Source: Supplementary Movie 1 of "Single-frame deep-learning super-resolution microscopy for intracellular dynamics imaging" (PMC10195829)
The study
The authors develop SFSRM, a pair of neural networks (one raises signal-to-noise, one raises resolution) trained on matched wide-field and STORM images, which computes a super-resolution image from each single diffraction-limited frame. They apply it to organelles in living cells.

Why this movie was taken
It is a live-cell test on the endoplasmic reticulum (ER). Beas2B cells (a human cell line) express EGFP-Sec61β, which marks the ER; no drug treatment is described. Left panel (WF): the raw wide-field image. Right panel (SFSRM): the network's reconstruction of the same field, not a separate recording. Both are shown in cyan. Recorded on a Zeiss Elyra 7 at 100 Hz for 5000 time points at 15 W/cm2; the printed counter gives the frame number (0 to 4960, about 50 s), and the movie skips frames. The recorded region is stated as 25.6 × 25.6 µm; the panels may show a crop. Scale bar 2 µm.

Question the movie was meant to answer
How do the ER network and its fluorescence signal behave over thousands of frames of continuous imaging, and what can be followed in each panel?

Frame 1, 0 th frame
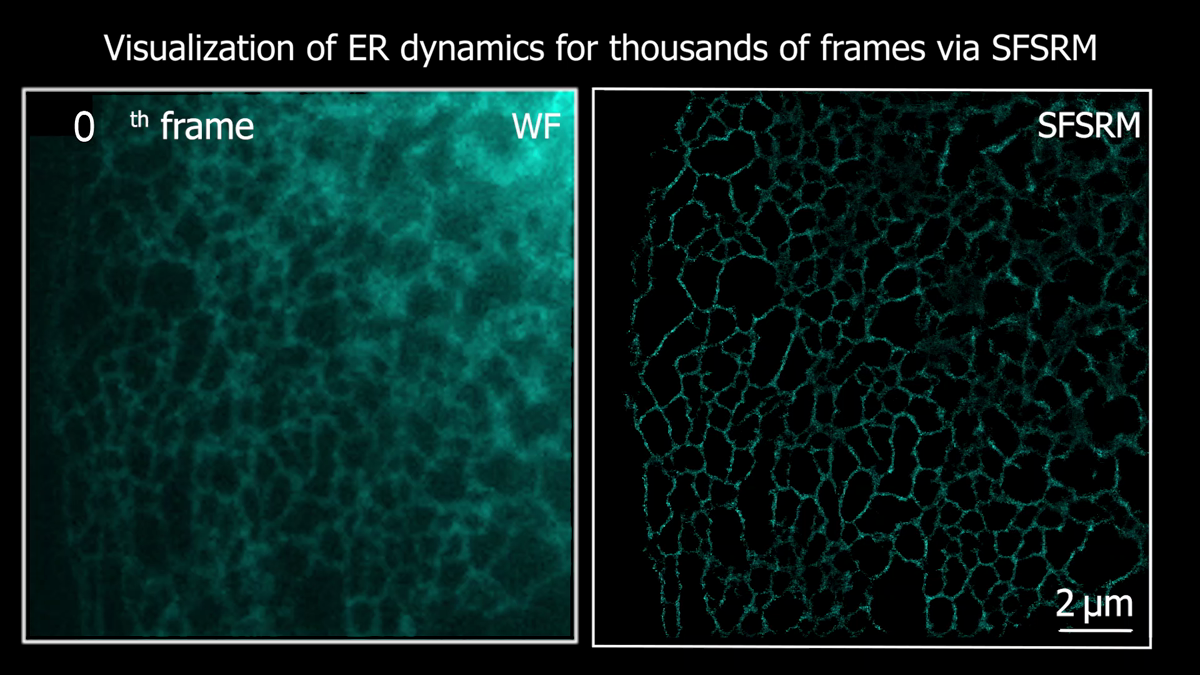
The endoplasmic reticulum (ER) spreads through the thin margin of this Beas2B cell as a continuous web of membrane tubules joined mostly at three-way junctions, enclosing polygons of cytosol roughly 0.5 to 2 µm across. EGFP-Sec61β, a tail-anchored subunit of the protein-translocation channel, sits in the membrane of both tubules and sheets, so its signal reports where ER membrane lies. From other work, reticulons and REEPs curve the tubules, atlastin fuses them into junctions, and motors or growing microtubule tips pull out new ones, so the web constantly rearranges as it serves protein synthesis, lipid supply and calcium storage. Imaging at 100 Hz for about 50 s should reveal that remodelling and how well the fluorophore survives it.

At the start the network is intact and well connected. Toward the cell edge it thins to a single layer, with some long tubules running along the margin. Toward the opposite upper corner, raw Sec61β signal rises to a haze, probably because the cell thickens toward its centre and ER layers overlap, though sheets or dense tubule matrices could contribute. There the reconstruction shows faint, patchy strands, so its connections are less certain than at the edge. One frame cannot yet show motion.

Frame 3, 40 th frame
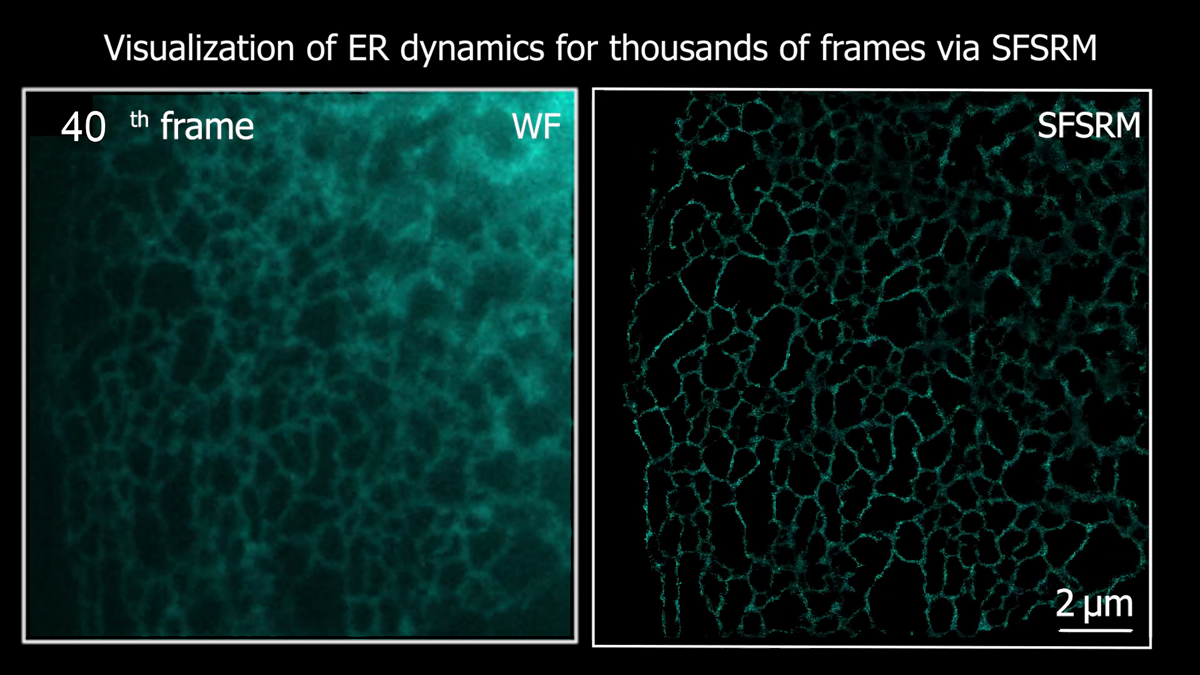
Over these 0.4 s the ER keeps its overall layout while its tubules shift and flex. Most polygons can be matched to the start, including the large one near the cell edge and the long tubule below it, but their sides have bent and some junctions have moved by a fraction of a micrometre. That fits a fluid membrane web jostled by thermal and ATP-driven cytoplasmic forces. In COS-7 cells, growing ER tubules advance at about 1 µm/s (PMC11494354), so little wholesale rebuilding is expected yet.

Near the upper cell margin, one polygon now appears as an open hook, and the outermost tubules look more broken. A tubule may have detached or left focus, but the raw signal there is so weak that the network could simply have missed segments, so I would not call it fission.

Raw Sec61β signal has already dropped by about a tenth, and by the same fraction at the cell edge and in the thick region. A loss that even points to EGFP bleaching, or to entry into a dark state, rather than to ER moving away, since the mesh remains.

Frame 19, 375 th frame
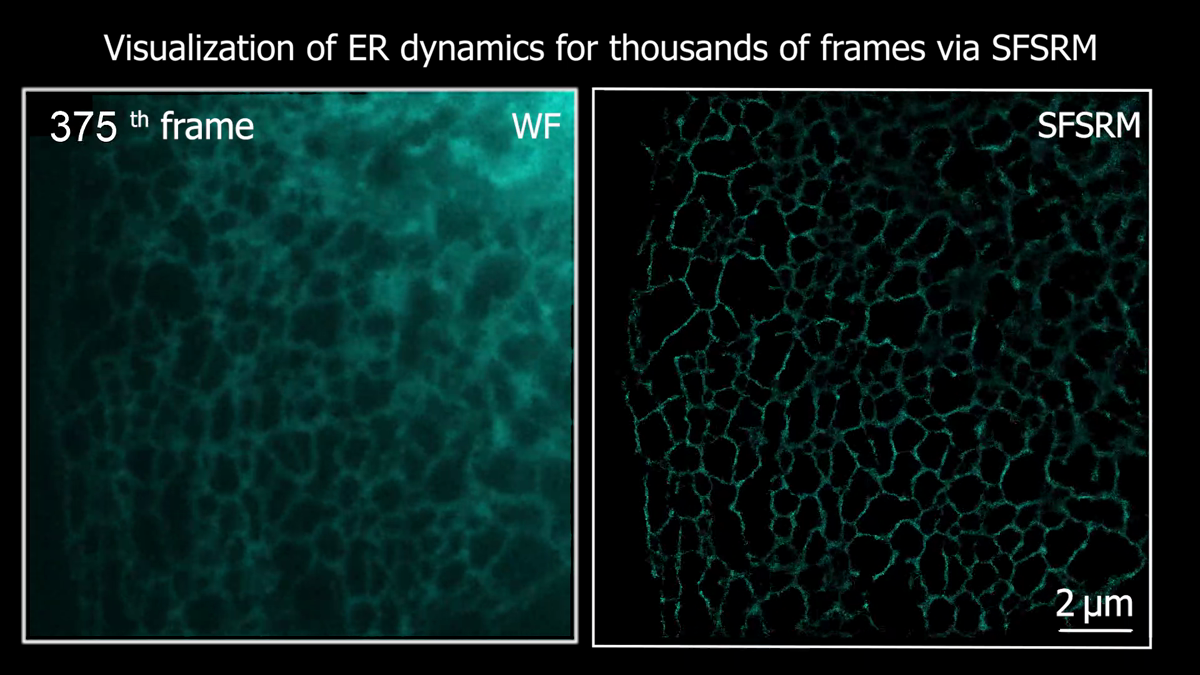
Over these 3.35 s the ER goes beyond flexing and begins to remodel small meshes in its thicker region, while the thin web near the cell edge keeps its scaffold. The large polygon near the edge keeps its position, and so does the tall, narrow polygon inward of it, which stays open in both panels at about 0.9 µm² although its sides bend. Edge meshes of this size therefore last for seconds even as every side moves.

In the thicker region, a small Sec61β ring beside the large interior ER-free space changes form. A second small hole appears next to its own by about mid-interval, and the two then give way to one larger, roughly triangular mesh. A tubule probably slid or was lost between them, merging two meshes into one, though ER moving vertically could look similar. The large interior space gains contrast meanwhile. A compact bright patch nearby persists, suggesting a small sheet or dense tubule cluster.

The earlier hook has changed outline and still has apparent loose ends, so its connectivity remains uncertain. Bleaching is modest, and the mesh remains traceable.

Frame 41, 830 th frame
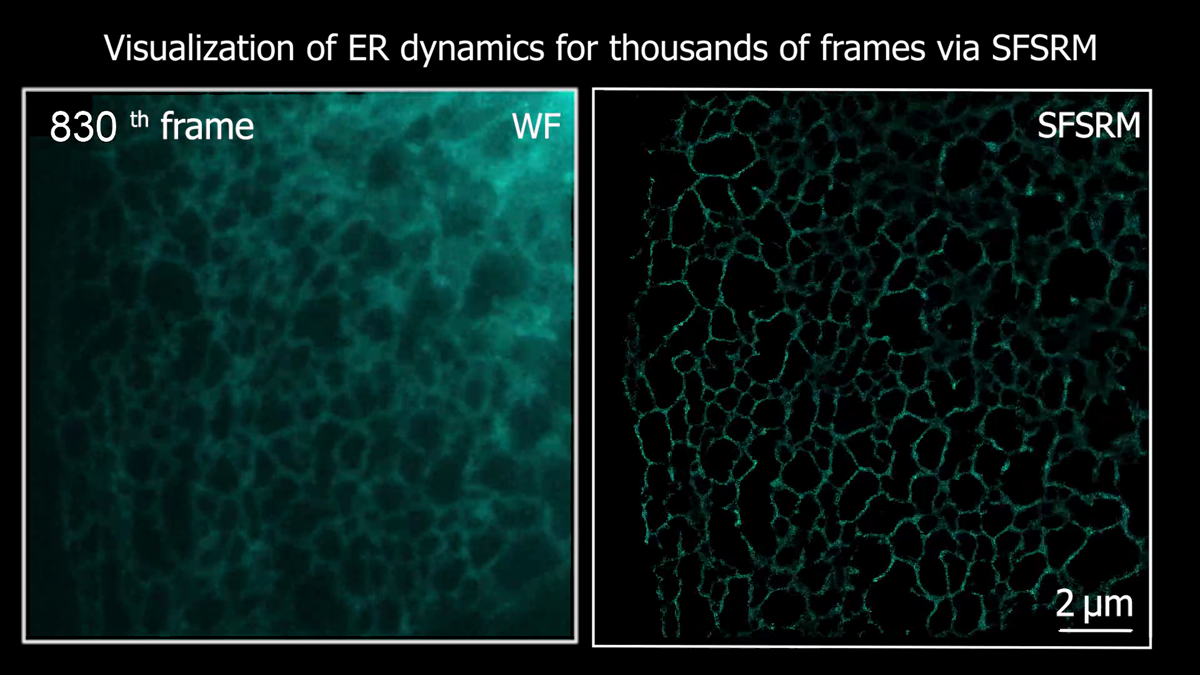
Over these 4.55 s the ER redistributes membrane most visibly in the thicker region, while the mesh near the cell edge mainly flexes. The compact Sec61β-rich patch noted earlier sharpens to a point, then loses contrast mostly in the second half. The triangular mesh that replaced the ring closes up late as bright signal gathers in its place, beside the large ER-free space. Uniform bleaching cannot explain such local losses and gains. Small sheets or dense tubule clusters may be spreading in one place and bunching in another, but moving in or out of focus would look similar.

Toward mid-field, a rounded ER-free space clears in the first half to about 0.4 µm² and persists beside an older, larger gap, below a bright patch that stays bright. Tubules may have slid apart there, or an unlabelled organelle pushed in.

At the upper margin, the reconstruction now shows a nearly closed polygon near the earlier hook. This weakens the case for lasting fission there, though refusion cannot be told from recovered detection. The large edge polygon remains recognisable, and overall signal loss is still modest.

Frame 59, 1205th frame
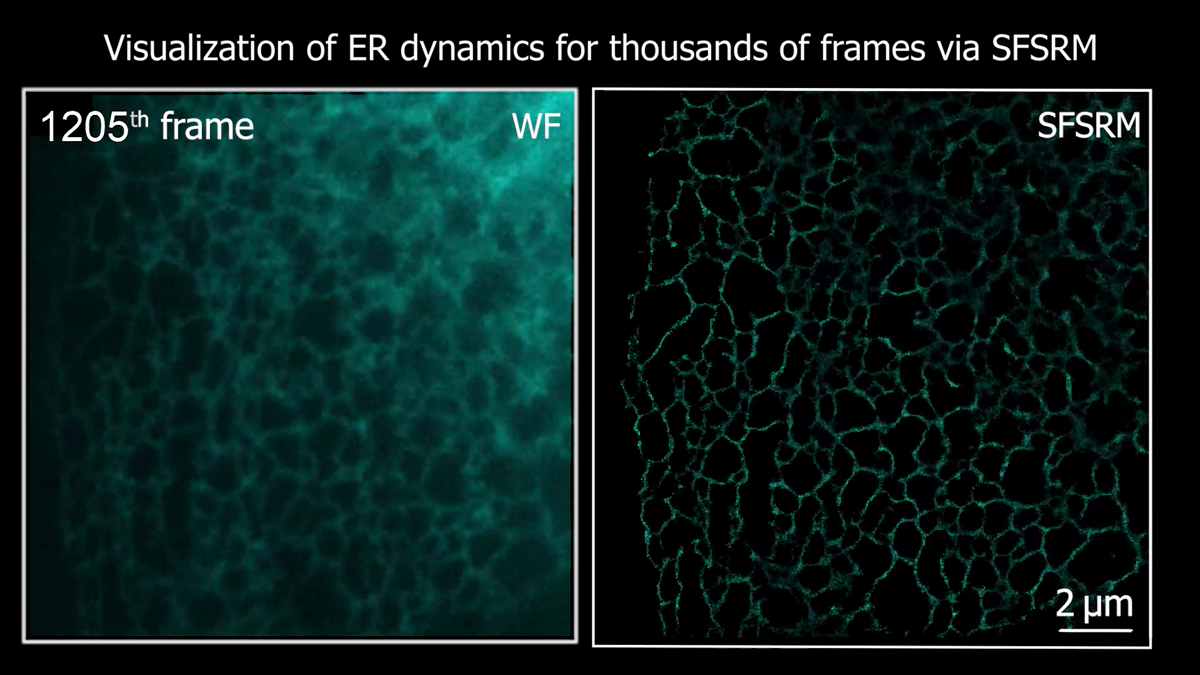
The ER keeps remodelling fastest in the thicker region over these 3.75 s, where some spaces that had been clear of membrane are now closing. A rounded gap toward the upper margin narrows progressively to a slit, mostly in the first half, and a tall gap just inward of mid-field fills progressively with faint Sec61β signal. The large interior space loses only a little area, from about 1.1 to 0.85 µm², and the reconstruction shows a short membrane stub projecting into it from its lower side. The Sec61β accumulation beside that space gathers into a compact bright spot toward the end, and the patch that had dimmed earlier brightens again, so that dispersal was at least partly reversible.

Tubules are probably sliding or growing into the closing gaps, drawing on nearby membrane. Two neighbouring gaps nearer mid-field stay put, which argues against drift of the whole field, but ER layers moving vertically could still mimic local filling.

Near the cell edge, the large polygon and a rounded loop at the upper margin persist while their sides flex, so the earlier hook more likely reflected a transient gap or missed segment than lasting disconnection. Bleaching remains modest.

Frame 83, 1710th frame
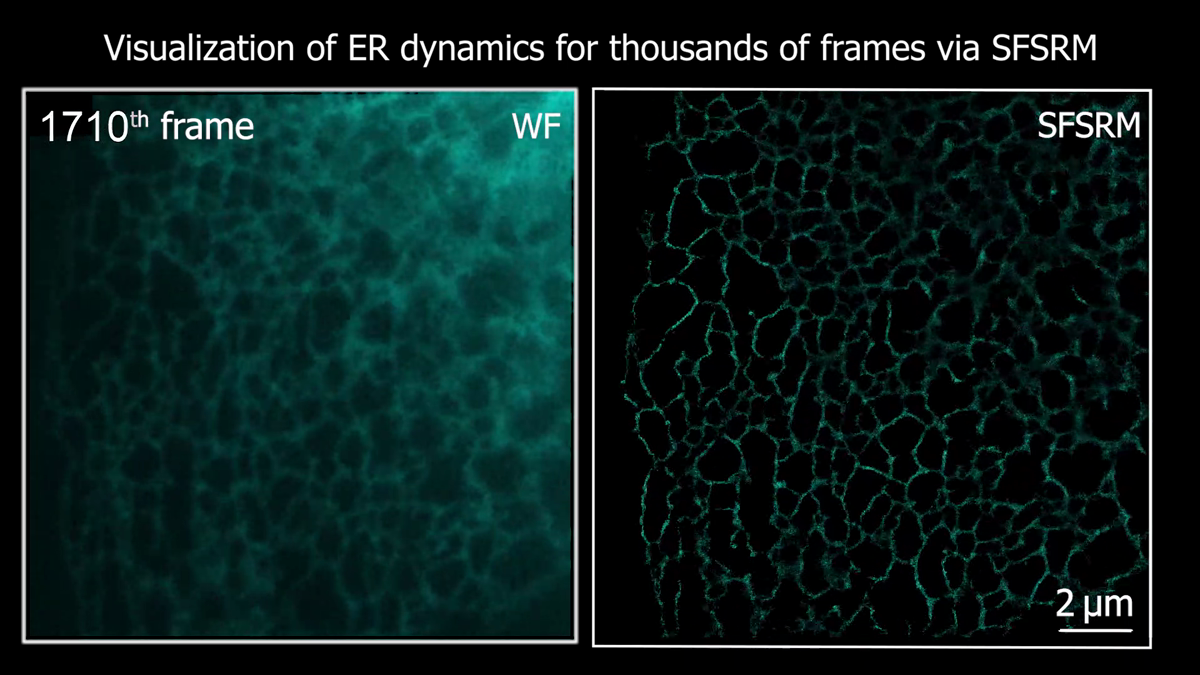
The ER keeps opening and subdividing its mesh over these 5.05 s. In the thicker region, a rounded ER-free space appears early between the brightest Sec61β area and the large interior space, persists for most of the interval, then narrows. Another, closer to that bright area, clears by the second half. Tubules probably slide aside and later return, or an unlabelled organelle passes; vertical movement could look similar.

The large interior space stays open throughout at about 1 µm². The stub on its lower side persists and lengthens modestly toward the middle, and by the end it shows faintly in the raw signal too, so it is probably a free-ended tubule rather than a reconstruction artefact. A Sec61β-rich patch beyond this space disperses steadily.

Of the two steady mid-field gaps, one keeps its shape while thin membrane strands subdivide the other from mid-interval, in both panels. Tubule growth or lateral sliding would explain this; no growing tip is resolved there.

Nearer the cell edge, the large polygon is drawn into a triangle without losing area, and the tall polygon inward of it narrows as small meshes appear at its lower end. The wider web stays connected despite modest bleaching.

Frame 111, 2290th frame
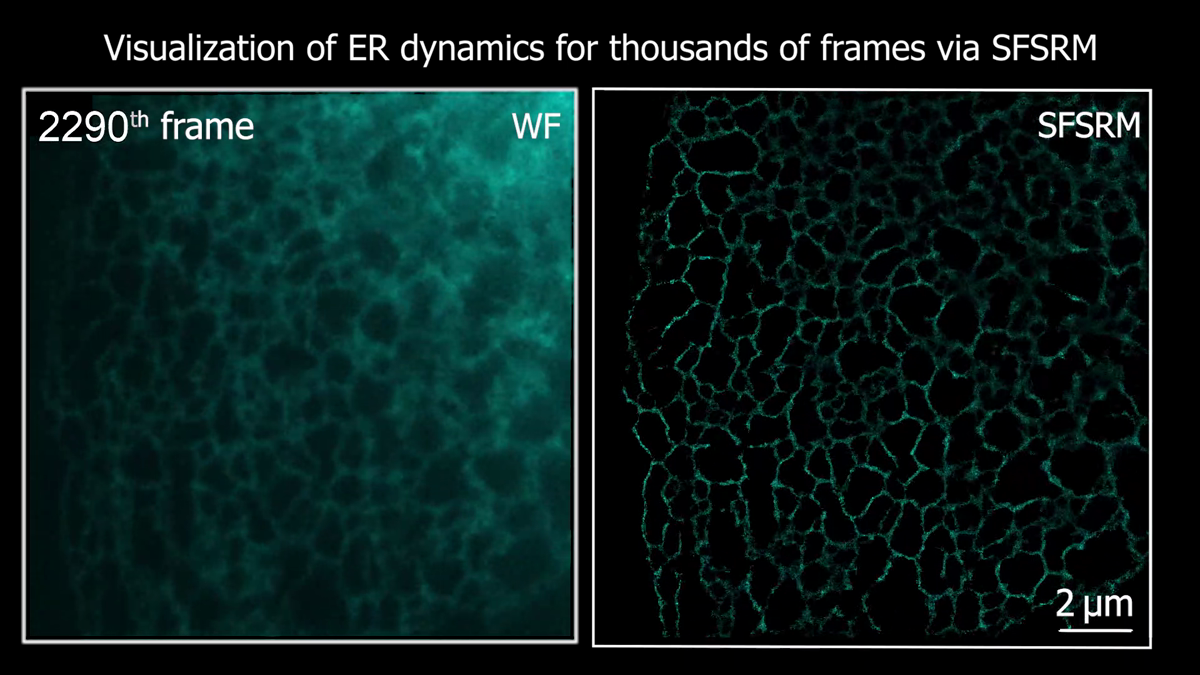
The ER keeps trading open spaces for finer mesh over these 5.8 s, in both directions. At mid-field, the strand dividing one of the two neighbouring gaps does not disappear: small meshes fill the narrow strip on its outer side, so by the end the strand forms the outer wall of a smaller gap, now about 0.7 instead of 1 µm². Its round neighbour barely changes. Just below, small meshes give way around mid-interval to a wide ER-free space that persists in both panels. Probably tubules slid sideways and their junctions merged, though retraction is possible.

In the thicker region, the gap near the brightest Sec61β area fills from early on, while another toward the upper margin becomes clearer late. The large interior space stays open, its stub shortening and lengthening; at the very end the reconstruction hints at a fainter strand reaching the far wall. Sec61β signal regathers beside it, a local gain that bleaching cannot produce, although vertical movement could.

Nearer the cell edge, the large triangular polygon shrinks in the second half from about 1.5 to 0.7 µm², as its inner wall swings outward or a strand crosses it. The upper-margin loop stays closed, supporting continuity there.

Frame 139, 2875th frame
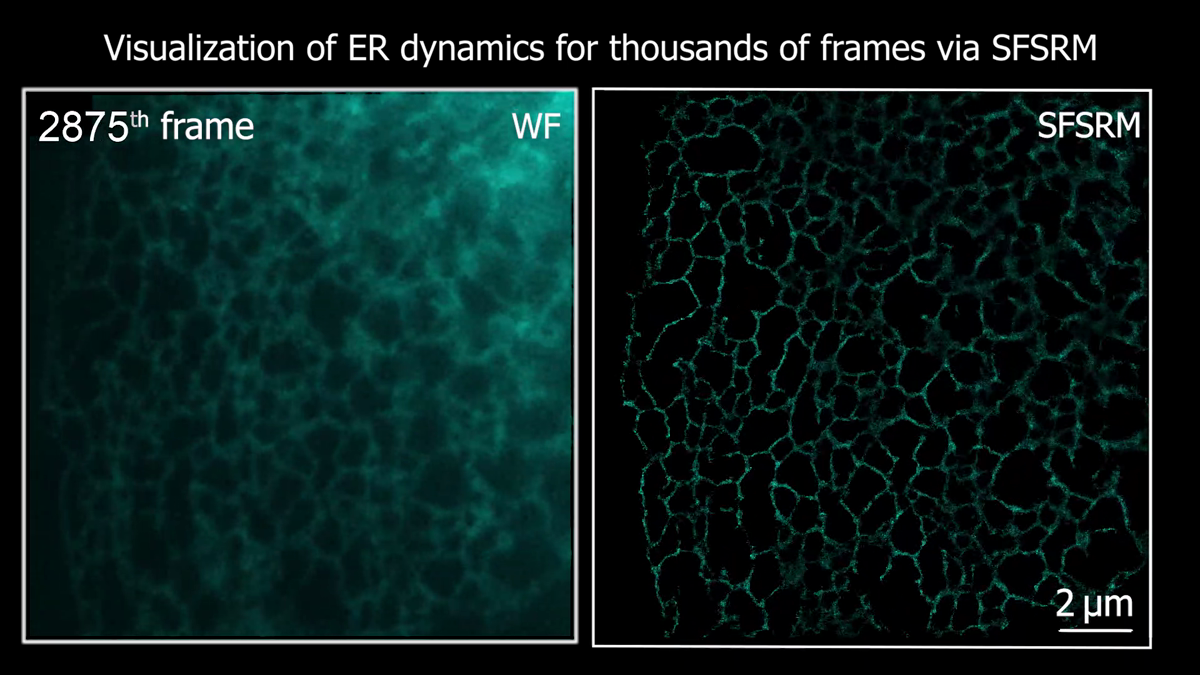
The ER partitions the largest space in its thicker region over these 5.85 s. Where a free-ended stub had projected, a continuous strand crosses the large interior space from about a third of the way through and stays to the end. In the raw signal the space splits around mid-interval: the half nearer mid-field remains clear at about 0.5 µm², while the other turns hazy. A tubule growing across and fusing with the far wall is the simplest reading, but the stub had lingered for over 10 s, slow beside the roughly 1 µm/s of growing tubules in COS-7 cells (PMC11494354), and a strand sliding in from another layer is possible. Meanwhile the filled gap nearer the brightest Sec61β area reopens.

At mid-field, the gap bounded by the former dividing strand grows progressively taller, nearly doubling in area. Its round neighbour stays in place. Bordering junctions probably slide apart rather than tubules breaking, although no single junction can be followed throughout. The wide space just below persists, and the junction under the pair becomes a bright triangle by the end.

Near the cell edge, the large polygon widens again to almost 1.5 µm², so its narrowing was reversible. The upper-margin loop persists. Bleaching remains modest at about 29 s.

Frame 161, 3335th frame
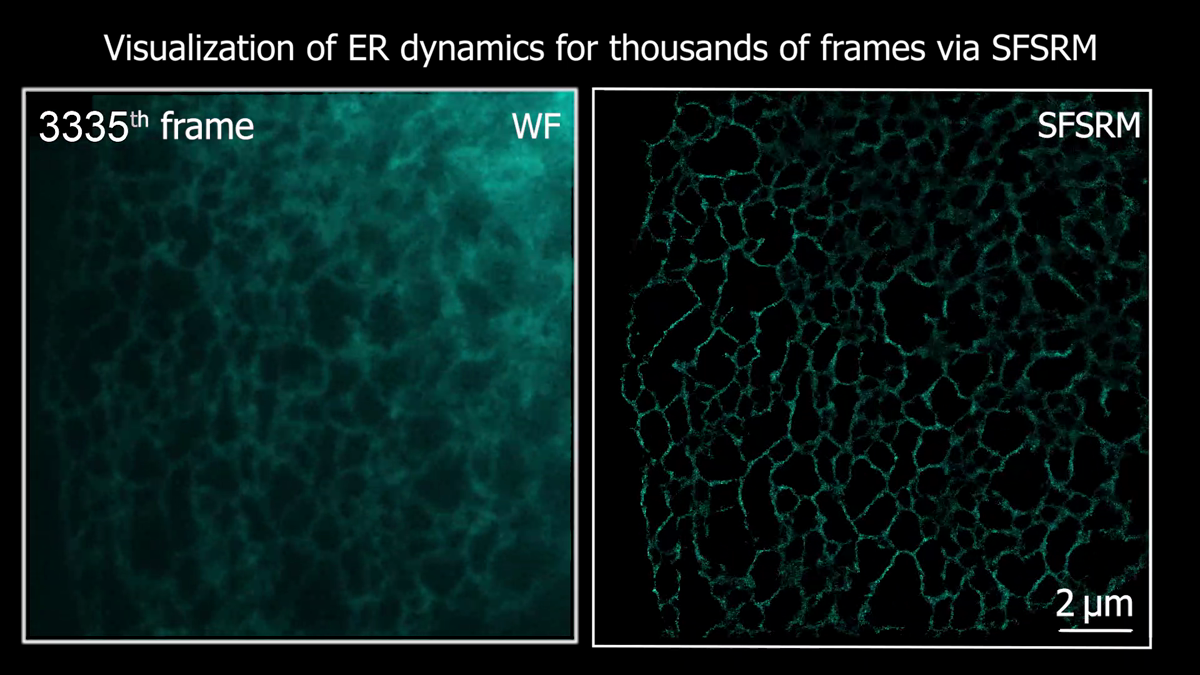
The ER holds its new partition in the thicker region while opening its mesh elsewhere over these 4.6 s. The strand still crosses the former large interior space; the compartment nearer mid-field stays clear at about half its old area and the other remains hazy, so the division is no brief flicker. The gap nearer the brightest Sec61β area deepens to about 1 µm². Sec61β signal toward the upper corner spreads into a broader bright patch by mid-interval; overlapping or refocusing ER layers could explain this as well as local gathering.

Above the round mid-field gap, a Sec61β-rich patch present since the start loses much of its contrast. A small sheet or tubule cluster may be opening into mesh there, while the junction below the pair of gaps brightens as a triangle. Both changes are local and in opposite directions, which bleaching cannot produce.

Lower along the cell edge, a tall ER-free space that was already present widens in both panels. Tubules there probably slid sideways and merged junctions, although loss of dividing tubules is possible.

The tall mid-field gap, its round neighbour and the upper-margin loop persist, and the mesh remains traceable at about 33 s.

